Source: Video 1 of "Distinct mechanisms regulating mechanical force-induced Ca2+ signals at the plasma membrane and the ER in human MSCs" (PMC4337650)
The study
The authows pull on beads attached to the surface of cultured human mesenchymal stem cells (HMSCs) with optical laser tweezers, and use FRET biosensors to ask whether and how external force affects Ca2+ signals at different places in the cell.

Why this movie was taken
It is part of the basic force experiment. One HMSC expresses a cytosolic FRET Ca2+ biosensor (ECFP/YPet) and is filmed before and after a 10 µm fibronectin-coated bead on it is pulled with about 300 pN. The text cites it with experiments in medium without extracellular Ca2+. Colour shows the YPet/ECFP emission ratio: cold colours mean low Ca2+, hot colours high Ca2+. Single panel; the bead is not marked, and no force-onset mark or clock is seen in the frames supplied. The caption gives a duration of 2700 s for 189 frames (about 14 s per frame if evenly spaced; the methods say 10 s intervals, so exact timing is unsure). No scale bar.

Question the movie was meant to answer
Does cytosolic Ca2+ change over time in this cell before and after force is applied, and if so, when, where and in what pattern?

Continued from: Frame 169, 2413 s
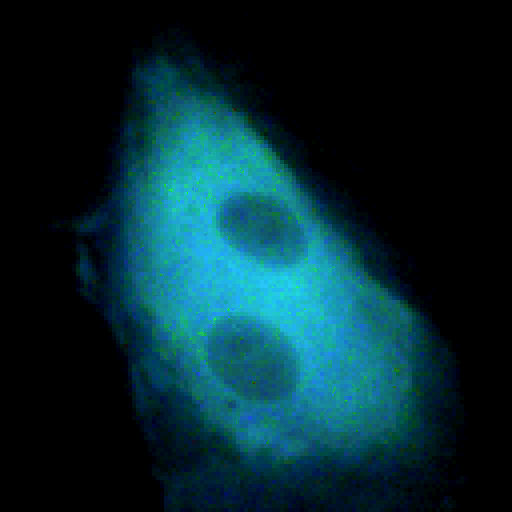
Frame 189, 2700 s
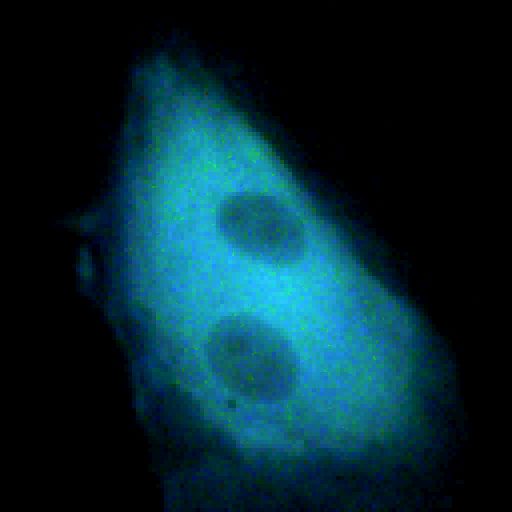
The cell fires four more Ca2+ rises about 30-60 s apart, then falls silent. At 2441 s the biosensor ratio is saturated over the flank away from the side process and the upper nucleus is high, with the pointed end still only modestly raised; by 2456 s the flank is nearly recovered and the pointed end is highest. At 2499 s a rise again fills the flank and fades toward the nuclei without reaching the pointed end. At 2542 s the cell is saturated almost throughout, clearing last at the pointed end by 2556 s, and at 2571 s a small focus flares at the flank edge alone and is gone by 2585 s apart from a trace.

The flank is thus again the start wherever the order can be seen, probably because sensitive IP3 receptors or nearby Ca2+ entry sit there. Strong rises that cross the cell are followed by weak ones that stay local, as expected if IP3 receptors and the ER need time to recover. Full recovery between rises fits this cycle better than a persistently open channel.

The cell is then quiet in every sample from 2599 to 2700 s, longer than any pause since the first rise after the "Force" label. The train has therefore stopped or slowed markedly, whether because the stimulus adapted, stores ran low or the pull ended. The nuclei and outline hold, without visible contraction.

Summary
This human mesenchymal stem cell holds resting cytosolic Ca2+ for most of the movie, probably by balancing ER release and membrane leak against SERCA and plasma-membrane pumps. The biosensor ratio is quiet for the first 14 minutes, including almost seven after the "FN-bead" label (445 s). Three rises come before the "Force" label: a cell-wide jump at 862 s, a rise that starts near the lower nucleus at 919 s and reaches the whole cell at 933 s, and a graded rise at 1522 s that clears by 1551 s.

After the "Force" label, which appears at 1924 s, the cell stays at rest until 2025 s. Twelve rises then start between 2039 and 2571 s, on average about 48 s apart. Seven reach the pointed end (2039, 2111, 2169, 2255, 2355, 2441 and 2542 s) and five stay mainly at the flank away from the side process (2068, 2212, 2298, 2499 and 2571 s). The cell is quiet in every sample from 2599 to 2700 s. Repeated release through IP3 receptors with SERCA refilling would explain this, but the movie shows neither molecule. The nuclei and main outline hold, so no strong contraction is visible.

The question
Cytosolic Ca2+ changes as brief, separate rises, sparse before the "Force" label (three in about 32 minutes) and repetitive after it (twelve in under nine minutes). The first follows the label by about 115 s, if no recording time is missing there. Where the order can be seen after the label, a rise starts at the flank away from the side process and sweeps to the pointed end, which clears last. Most rises clear within about 15-30 s, and there is no sustained plateau.

Force probably promotes these oscillations, but one cell without an unpulled control cannot prove it, and the cell also fired before the label. The pull and bead are not visible. Fronts that repeatedly move from flank to pointed end make an imaging fault an unlikely cause of the train; the 862 s jump, which follows an abrupt dimming, is the least certain rise. Neither the Ca2+ source nor the medium can be read from the frames. In other work, oscillations evoked in these cells by substrate stretch needed extracellular Ca2+ (PMC4203723), so the source here needs its own test.

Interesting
1. The same flank starts rises again and again (2097, 2169, 2355, 2441, 2571 s). It could lie near the bead, or hold IP3 receptors that are tethered to actin and so licensed to release Ca2+, as shown in other cells (PMC8302619). Confidence is high for the recurrent site and low for its cause. Imaging at about one frame per second with bead position, and moving the bead to another place, would test this.

2. Rises that cross the cell are often followed 29-58 s later by ones that stay at the flank. This could reflect incomplete recovery of IP3 receptors or the ER. Confidence is moderate, because 14 s sampling may catch some waves early. Faster imaging with an ER Ca2+ sensor in the same cell would test it.

3. The resting ratio drifts down slowly and is lower at 1896 and 2700 s than at 0 s. The cell may be losing Ca2+, as it could in Ca2+-free medium, but faster YPet bleaching could look the same. Confidence is high for the drift and low for its cause. Calibrating the ratio at the end and filming a Ca2+-insensitive ECFP/YPet control would separate these.

4. The thin side process remodels through the movie: by 1896 s it has a rounded tip on a thin strand, and by 2700 s the tip looks almost separate. This could be retraction with a fragment left behind. Confidence is moderate for the remodelling and low for separation, and a link to force is unsupported because it began earlier. Membrane and actin markers, with unpulled controls, would test it.

